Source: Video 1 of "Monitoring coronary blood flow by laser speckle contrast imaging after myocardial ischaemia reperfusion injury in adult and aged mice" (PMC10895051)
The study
The authors use laser speckle contrast imaging (LSCI), which needs no dye, on the exposed beating heart of anaesthetised, ventilated female C57BL/6 mice, to follow blood flow in the wall of the left ventricle.

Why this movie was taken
It is a control for motion, in an adult uninjured mouse. LSCI responds to any movement, of red blood cells or of the organ. An opaque, non-reflective card (dashed outline) lies on the proximal left ventricle and blocks signal from the blood beneath; the distal part is uncovered. Pseudocolour shows flux in arbitrary units, from blue (low) through green to red (high). Panel A: heatmap of the whole field. Panel B: heatmap only inside two outlined regions, over a greyscale image. Region 1 is uncovered ("ventricular perfusion and motion"); region 2 is on the card ("ventricular motion only"). Labels, caption and logos are slide graphics. Recordings were made at 25 frames per second; movie playback speed and scale are not given.

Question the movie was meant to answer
How does the flux signal compare between the covered and uncovered regions, and how does each behave over time as the heart beats?

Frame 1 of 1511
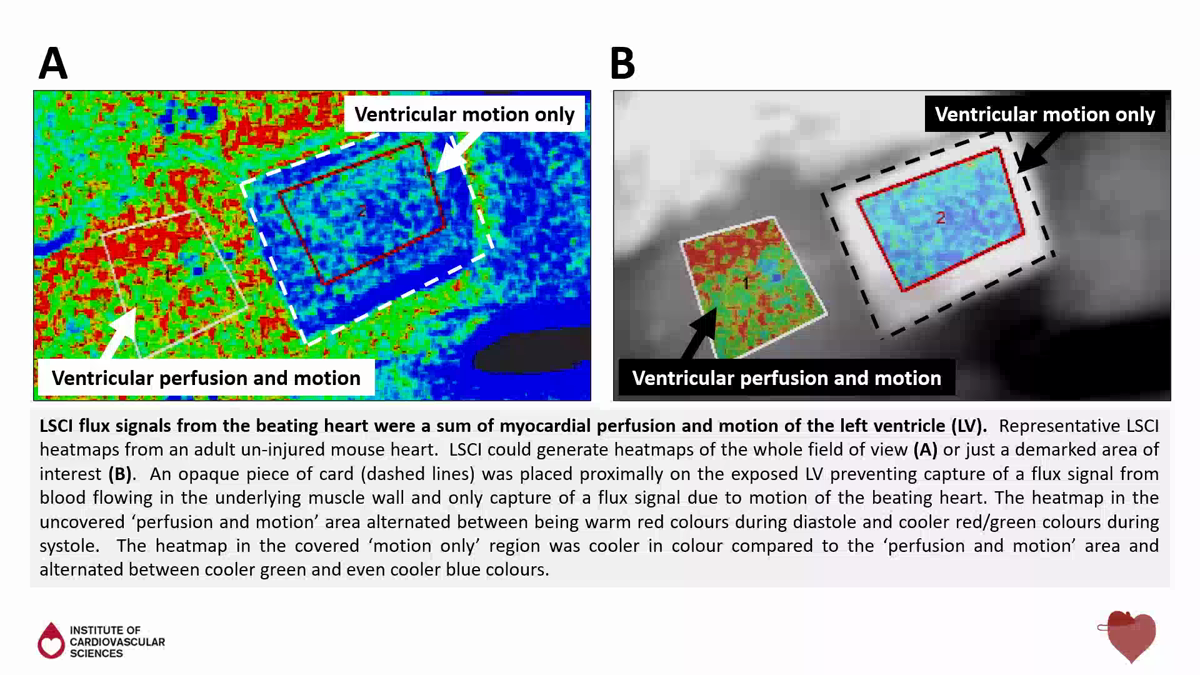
The left ventricle of an uninjured, ventilated mouse is pumping blood while its own wall is being fed by the coronary circulation. Coronary arteries supply a dense capillary bed between the cardiomyocytes. In large mammals contracting muscle squeezes the vessels within the wall, so left coronary inflow peaks in diastole. In mice this is disputed: several Doppler studies report a diastolic peak, but flow probes on open-chest, ventilated mice put it in systole (PMC12949131). Laser speckle blurs when red cells move, but also when the wall itself moves, and it mainly samples the superficial layer. The card tests how much of the flux is motion: it rides on the proximal ventricle but hides the blood beneath it.

At this instant the uncovered distal wall gives intermediate to high flux, highest in a patchy band along one side border of region 1, whereas the card gives low flux with scattered slightly higher spots. The card's signal fits ventricular motion, and the muscle's excess over it probably includes moving red cells. The difference is not a pure perfusion value, because card and muscle scatter light differently and the distal wall may move more than the proximal wall. Coarse grain covers even the still tissue beyond the card, so this opening value may not yet be fully averaged. One frame cannot fix the cardiac phase.

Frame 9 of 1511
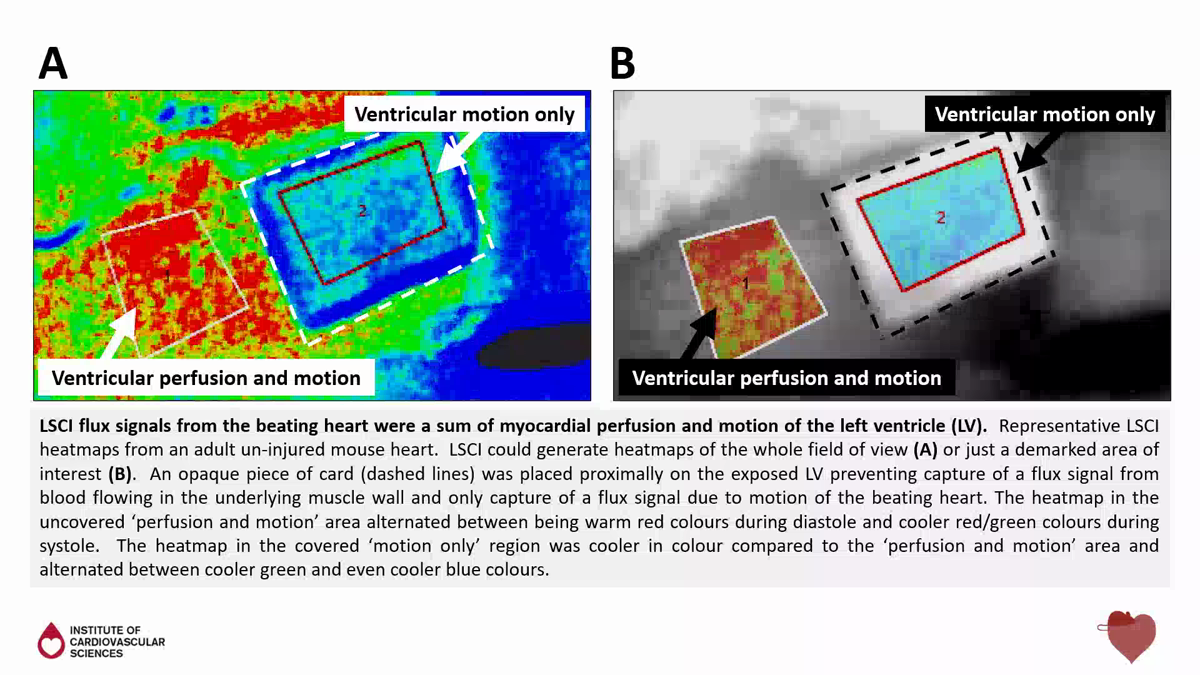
The covered and uncovered wall rise in flux together, but this first rise cannot be credited to the heart alone. Bare muscle goes from about a quarter to over half of its area at top of scale, filling in from the border that was already highest, and the card climbs to low-intermediate flux and then falls most of the way back. Over the same frames the coarse grain fades everywhere, including in the still tissue beyond the card, where it drops to about a quarter. Image settling therefore overlaps the change; the same laboratory's published settings average flux over 0.1 s (PMC10518412), and such a filter would need a few frames to fill. The card's fall while the grain is still clearing is better evidence that wall movement adds flux, because no blood signal should pass through the card. The muscle stays high as the card falls, perhaps because red cells keep moving, though stronger distal motion or the saturated scale could do the same.

The authors assign high flux to diastole. These frames show no independent sign of phase, and coronary inflow in mice may peak in either phase. Mouse hearts usually beat several times a second, so 25 frames per second samples each beat sparsely, and averaging blurs it further; ventilation could contribute too.

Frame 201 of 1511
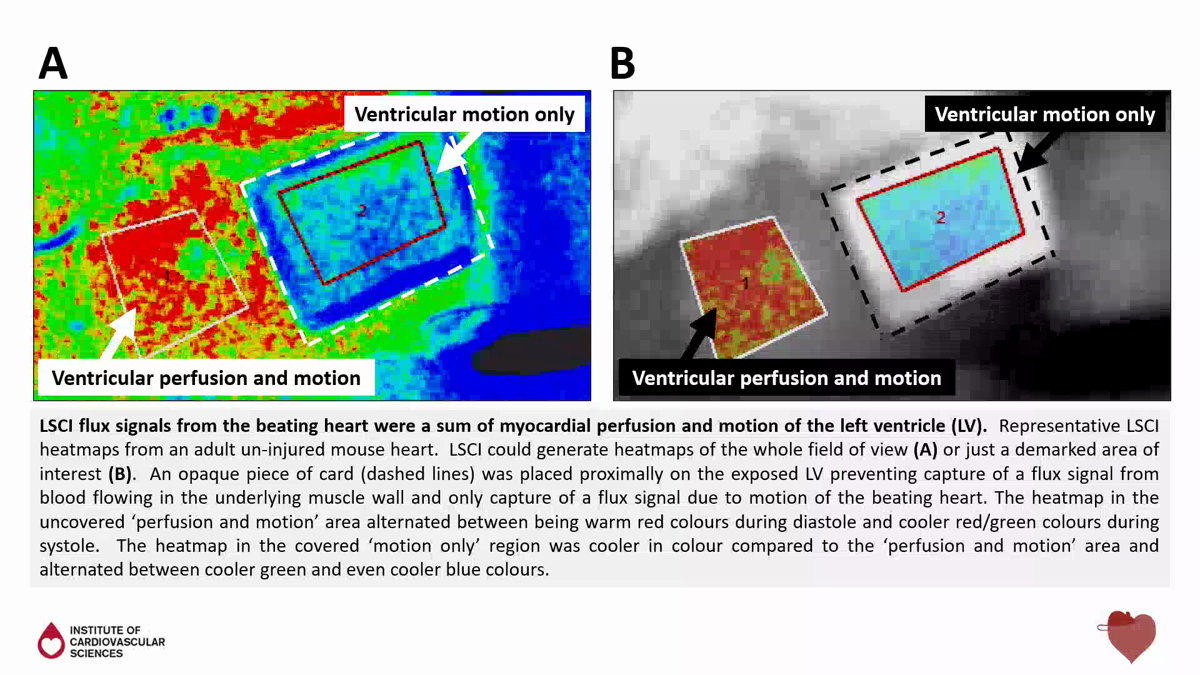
The ventricle cycles quickly with no lasting drift, so the superficial wall appears steadily supplied, as expected without injury. Muscle and card each peak more than twenty times in this interval, about once every eight frames, so their highs and lows last only a few frames each. The two regions mostly move together: the card swings between low and low-intermediate flux while bare muscle swings between mixed and nearly top-of-scale. Only rarely is the muscle high while the card is low, and at the end both are in the lower part of their range. That shared swing is what wall motion would add to both regions. The muscle's much higher level at every phase probably includes moving red cells, although saturation and stronger distal motion remain alternatives.

A lower-flux patch keeps returning in the muscle near the border facing the card, shifting within the fixed outline. It may be tissue with fewer superficial vessels, or less local motion, sliding as the wall moves. The card is also uneven, always higher along one long edge and by nearly the same amount at its peaks and troughs. A rocking card should differ more when it moves more, so tilt, lighting or contact is likelier, and one motion value cannot be subtracted everywhere.

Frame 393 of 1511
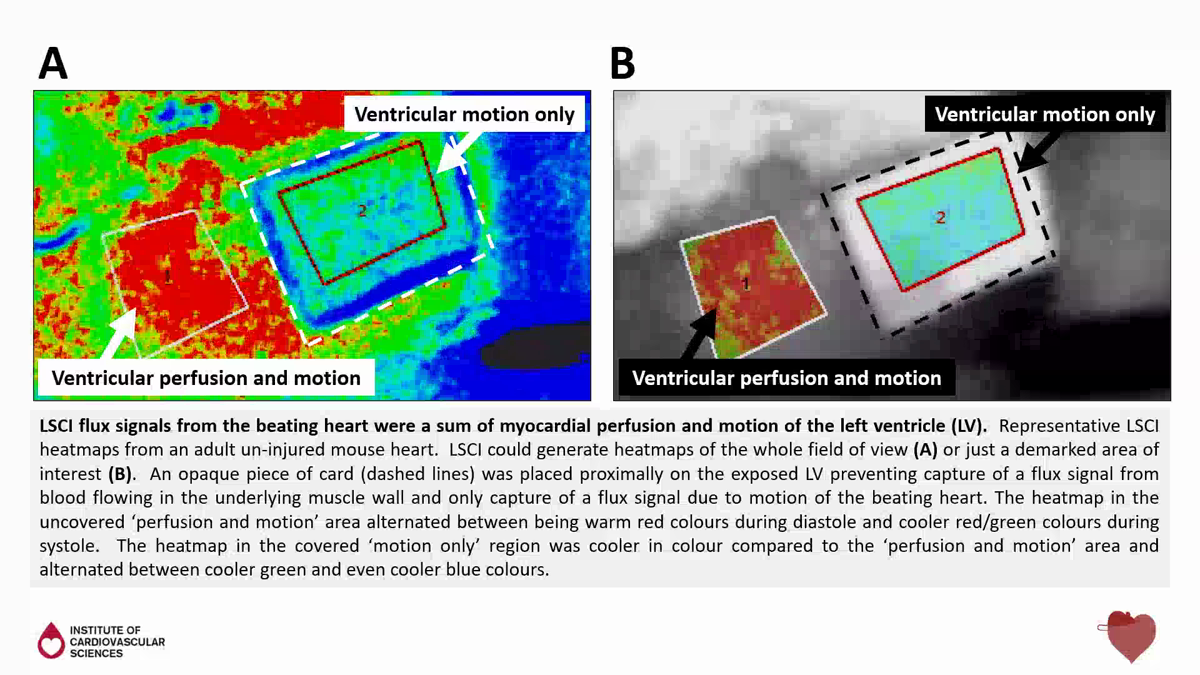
The ventricle keeps cycling about once every eight frames and ends in a high-flux phase in both regions. Bare muscle drops to mixed intermediate and high flux many times, most clearly when the card is near its lowest, and recovers to nearly top-of-scale as the card climbs to low-intermediate values, with no resolvable delay between them. That shared trough and rise is what wall motion would add to both regions. Tissue beyond the card stays low, which argues against a disturbance of the whole preparation, although it lies at the bottom of the scale.

Motion on the card does not predict the muscle completely: once the muscle was high while the card was low, and over the whole interval the two share only about half of their variation. Changing red-cell speed in the superficial vessels could explain the rest, but so could proximal and distal wall moving differently, or the saturated scale.

The low-flux patch facing the card fills in during the final high phase, so a fixed scarcity of vessels cannot be its whole explanation; local flow or motion there probably varies with the cycle, or the tissue slides beyond the outline.

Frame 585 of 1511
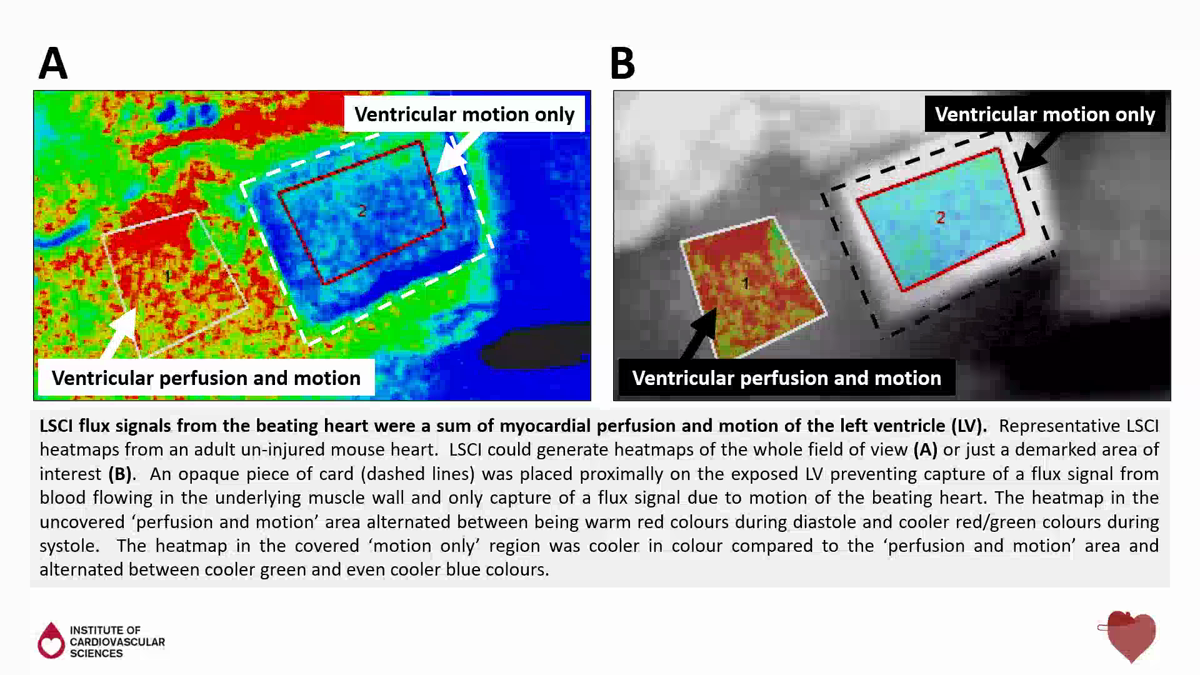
The ventricle passes through more than twenty further cycles and ends in a low-flux phase, which by the authors' reading is systole. Bare muscle swings repeatedly between nearly top-of-scale and an intermediate-high mixture, and the card is usually low at the same troughs, including the last. The match is not perfect: a few times the muscle stays high while the card is low, and a few times the reverse, so motion on the card alone does not set the muscle's signal. Even at its troughs the muscle's average stays well above the card's highest average, probably because red cells keep moving in the superficial vessels throughout the beat, though stronger distal motion could contribute.

The falls are uneven. A band along one side border of the muscle stays high while the side away from it becomes mottled. The band may lie over a larger vessel or more mobile wall, but it sits at the top of the scale, so a real fall there could be hidden.

The low-flux patch facing the card is most prominent when muscle flux is low, sometimes persists in a high phase, and shifts along that edge. Its earlier filling-in therefore need not mean that local flow changed; the tissue may have slid beneath the fixed outline.

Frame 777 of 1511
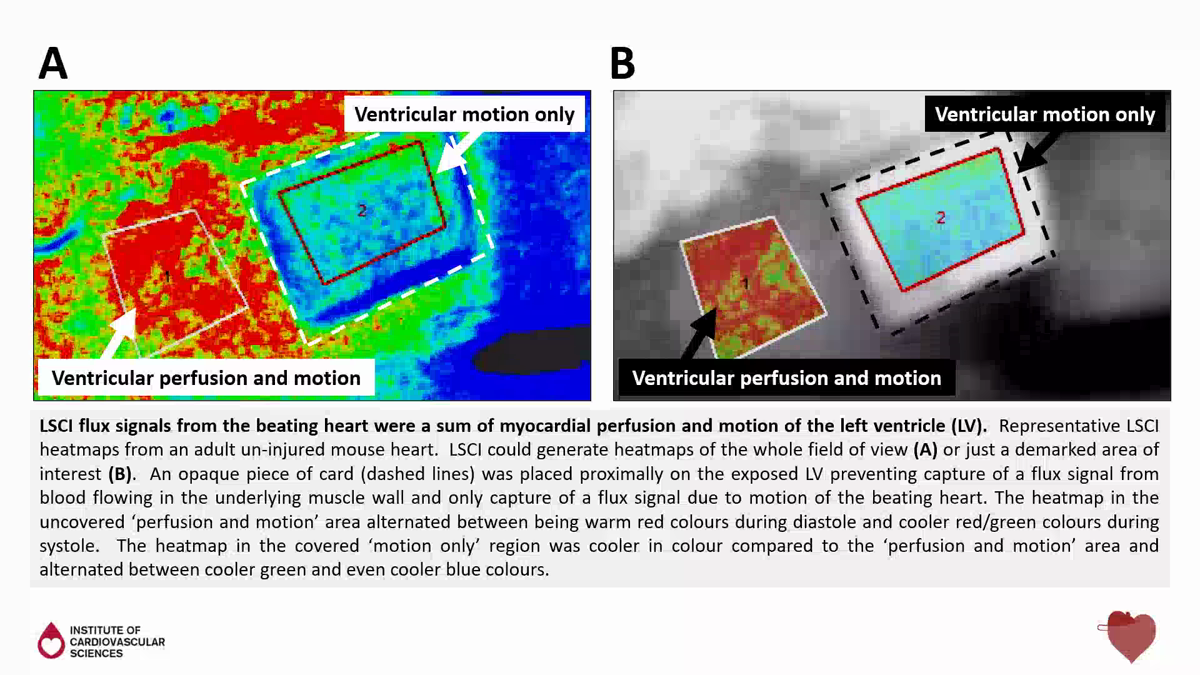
The ventricle passes through about two dozen short cycles with no lasting drift. The card jumps between low and low-intermediate flux within a few frames rather than climbing gradually, and the muscle usually rises and falls with it. There are exceptions in both directions: the muscle is occasionally mottled while the card is in its upper range, and occasionally high while the card is low. Motion on the card therefore explains part of the muscle's signal but not all of it. The remainder may be red-cell flow, or distal and proximal wall moving differently; no consistent delay separates the two regions. In a few frames, including one late trough seen only in the region-only heatmap, the whole-field heatmap still shows higher flux, so the panels are briefly out of step and timing is safest read within one panel.

The low-flux patch jumps between the border facing the card and a more inward position within a few frames, supporting tissue sliding beneath the outline. It is inward about equally often when the muscle is high and when it is low, so its position does not mark the flux phase.

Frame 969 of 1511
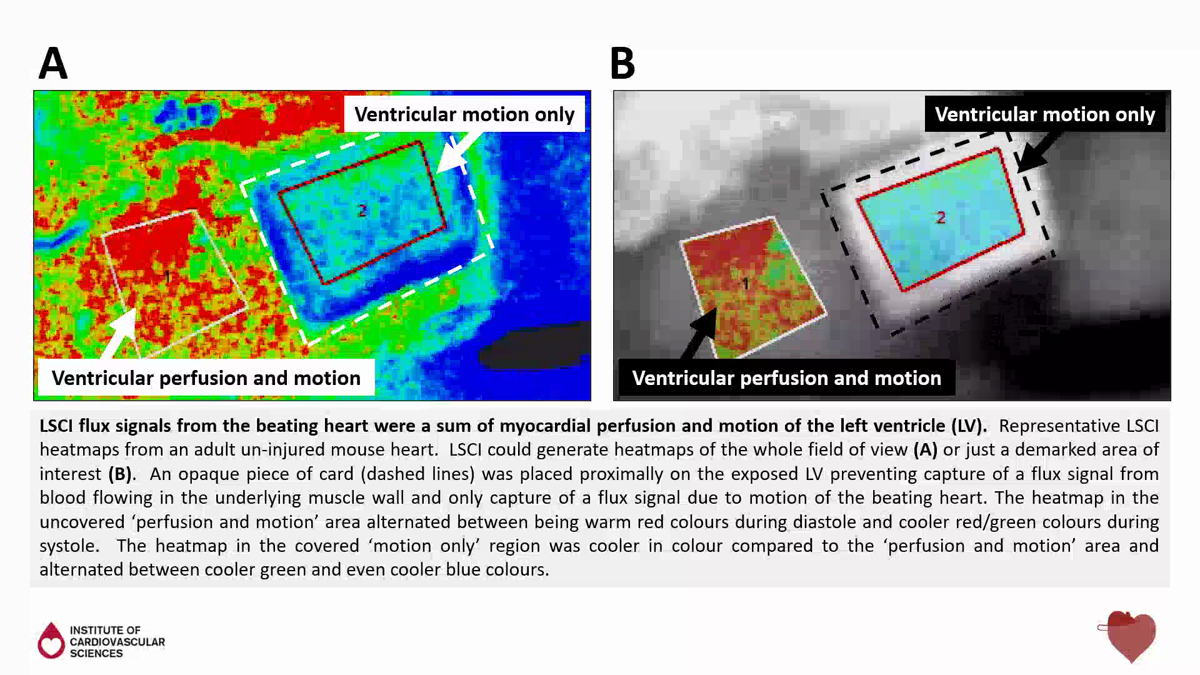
The ventricle runs through about two dozen cycles, still with no sign of lasting drift, and they vary in depth. In one the muscle falls to an unusually low, mottled state just as the card almost stops giving signal, then both recover within a few frames. Such a joint drop fits a momentary lull in wall motion reaching both regions; slower red cells could add to the muscle's part. In most cycles muscle and card rise and fall together, with no consistent tendency for the muscle to outlast the card.

At the troughs the side of the muscle away from the band becomes mottled while the band along the side border stays high, repeating the earlier pattern. This suggests a stable regional difference in superficial flow or wall mobility, though the band is saturated.

The low-flux patch is inward in about half of both high- and low-flux frames, so its position again does not follow the beat in any simple way. The earlier statement that the muscle stays well above the card's highest values needs narrowing: it holds for the muscle's average, but the lowest spot in this patch can match the card's brightest spots. There, motion alone could produce much of the signal.

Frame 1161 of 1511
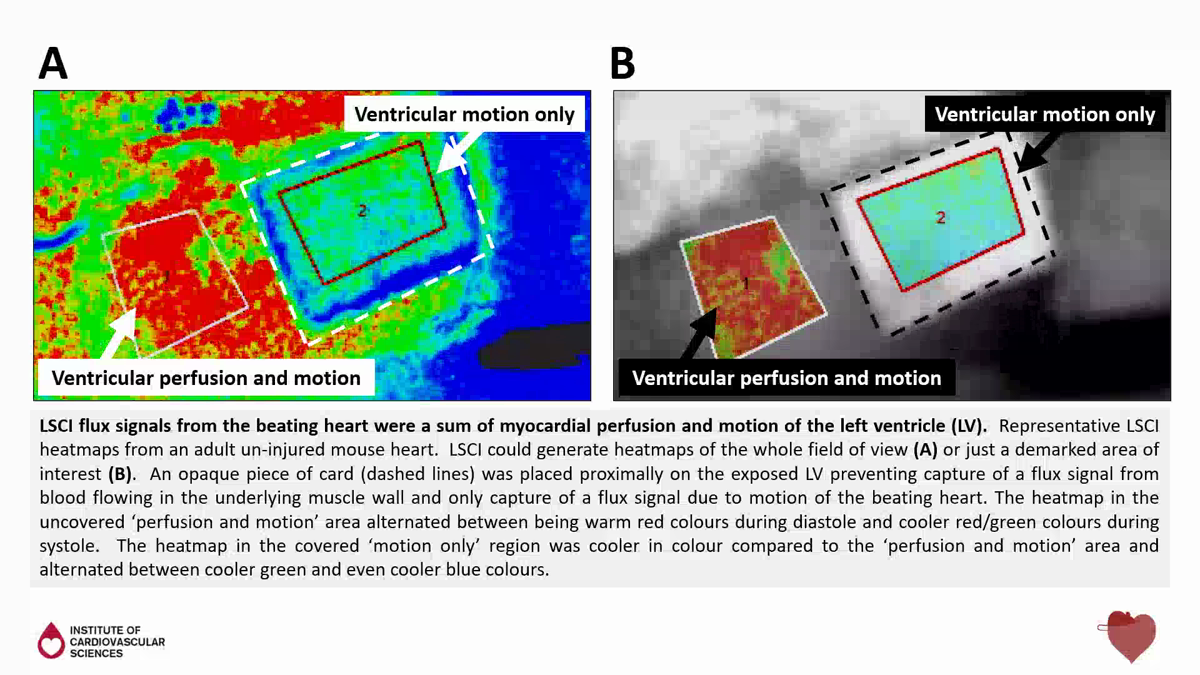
The ventricle completes about two dozen more cycles, with muscle and card usually rising and falling together, as a shared wall-motion component would predict. Neither region holds its level: the muscle's longest spell in the upper half of its range lasts only about a dozen frames, and the card may dip and rise again within it. Exceptions run both ways, with the muscle high over a still card once and mottled over a moving card a few times. Moving red cells could sustain the signal in the first case, but continued distal movement or saturation could too; in the second case proximal motion was plainly not enough to lift the muscle to its peak. At the end both regions are high together, the card with its highest spots along the same long edge and the muscle with lower flux at two corners.

The low-flux patch fades in most high phases and is plainest when muscle flux is low, when it also more often lies inward. Tissue sliding remains likely, but the patch moves within a few frames and its position alone does not reliably mark the muscle's flux phase.

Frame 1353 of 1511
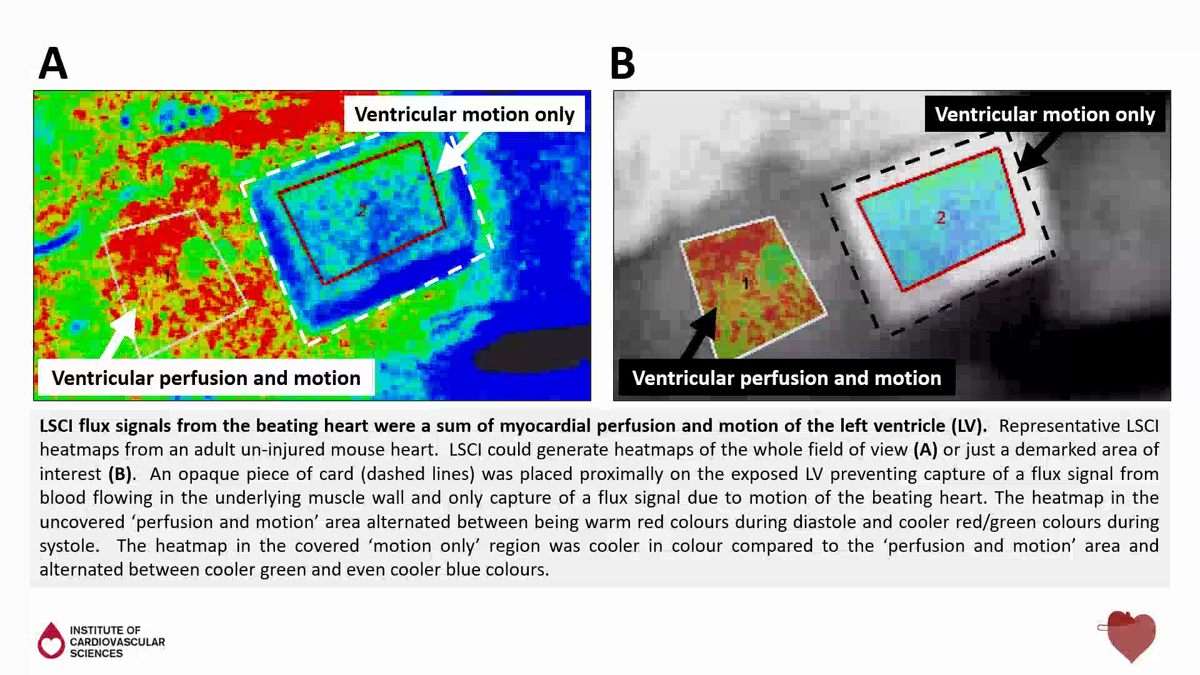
The ventricle keeps its fast rhythm, and several troughs are deep but brief rather than merging into one long decline. Three times in this interval covered and uncovered wall drop together, the card to its lowest and the muscle to a mottled state, and each time flux is higher again within a few frames. The side of the muscle away from the high band falls most. Slower wall movement would lower both regions. Squeezed superficial vessels, if this is systole as the authors read it, would add to the muscle's fall, although mouse coronary flow may instead peak in systole (PMC12949131). Between these troughs the muscle returns to nearly top-of-scale many times. Near the end the card is once well up, mainly along one long edge, while the muscle is still mottled, and soon afterwards the muscle is high over a quiet card. Such mismatches show that the two signals are not the same, but they run in both directions and do not establish that red-cell flow lags.

The low-flux patch shifts between the border facing the card and an inward position within a few frames and can lie inward at low flux. Its position therefore changes within single cycles, which fits tissue sliding under the outline.

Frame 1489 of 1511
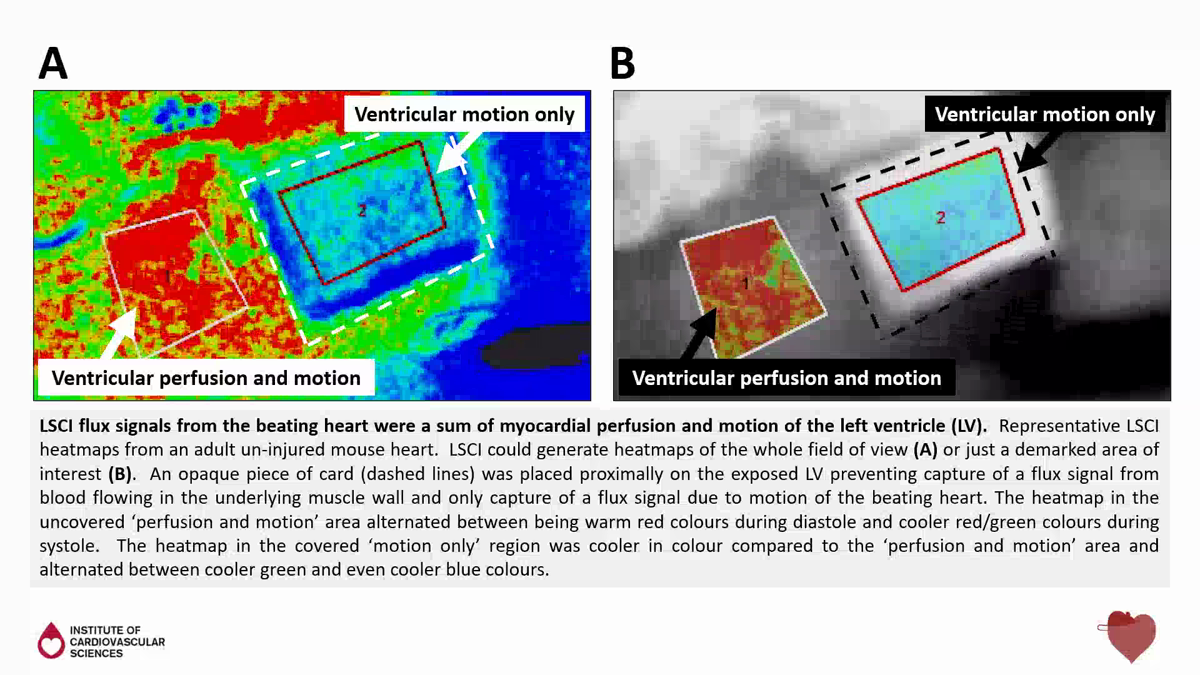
The ventricle continues the same short cycles, about sixteen in this interval, without a long trough or a slow decline. Bare muscle swings between mottled and nearly top-of-scale, and the card between low and low-intermediate flux across its face, usually in the same few frames. Bursts of proximal motion therefore generally accompany the muscle's recoveries, as a shared motion component predicts. The muscle stands far above the card at every phase; moving red cells probably supply much of this excess, though stronger distal motion and the saturated scale could also contribute. Its troughs here are shallower than the deepest ones before, so cycles differ in size, perhaps through sparse sampling of the beat or through ventilation. The low-flux patch fades at peaks and keeps shifting near the border facing the card.

Across the movie so far, the covered wall stays lower but still pulses, supporting flux as perfusion plus motion. Their coupling is strong but not complete, so the card reveals motion but cannot supply an exact correction for the muscle.

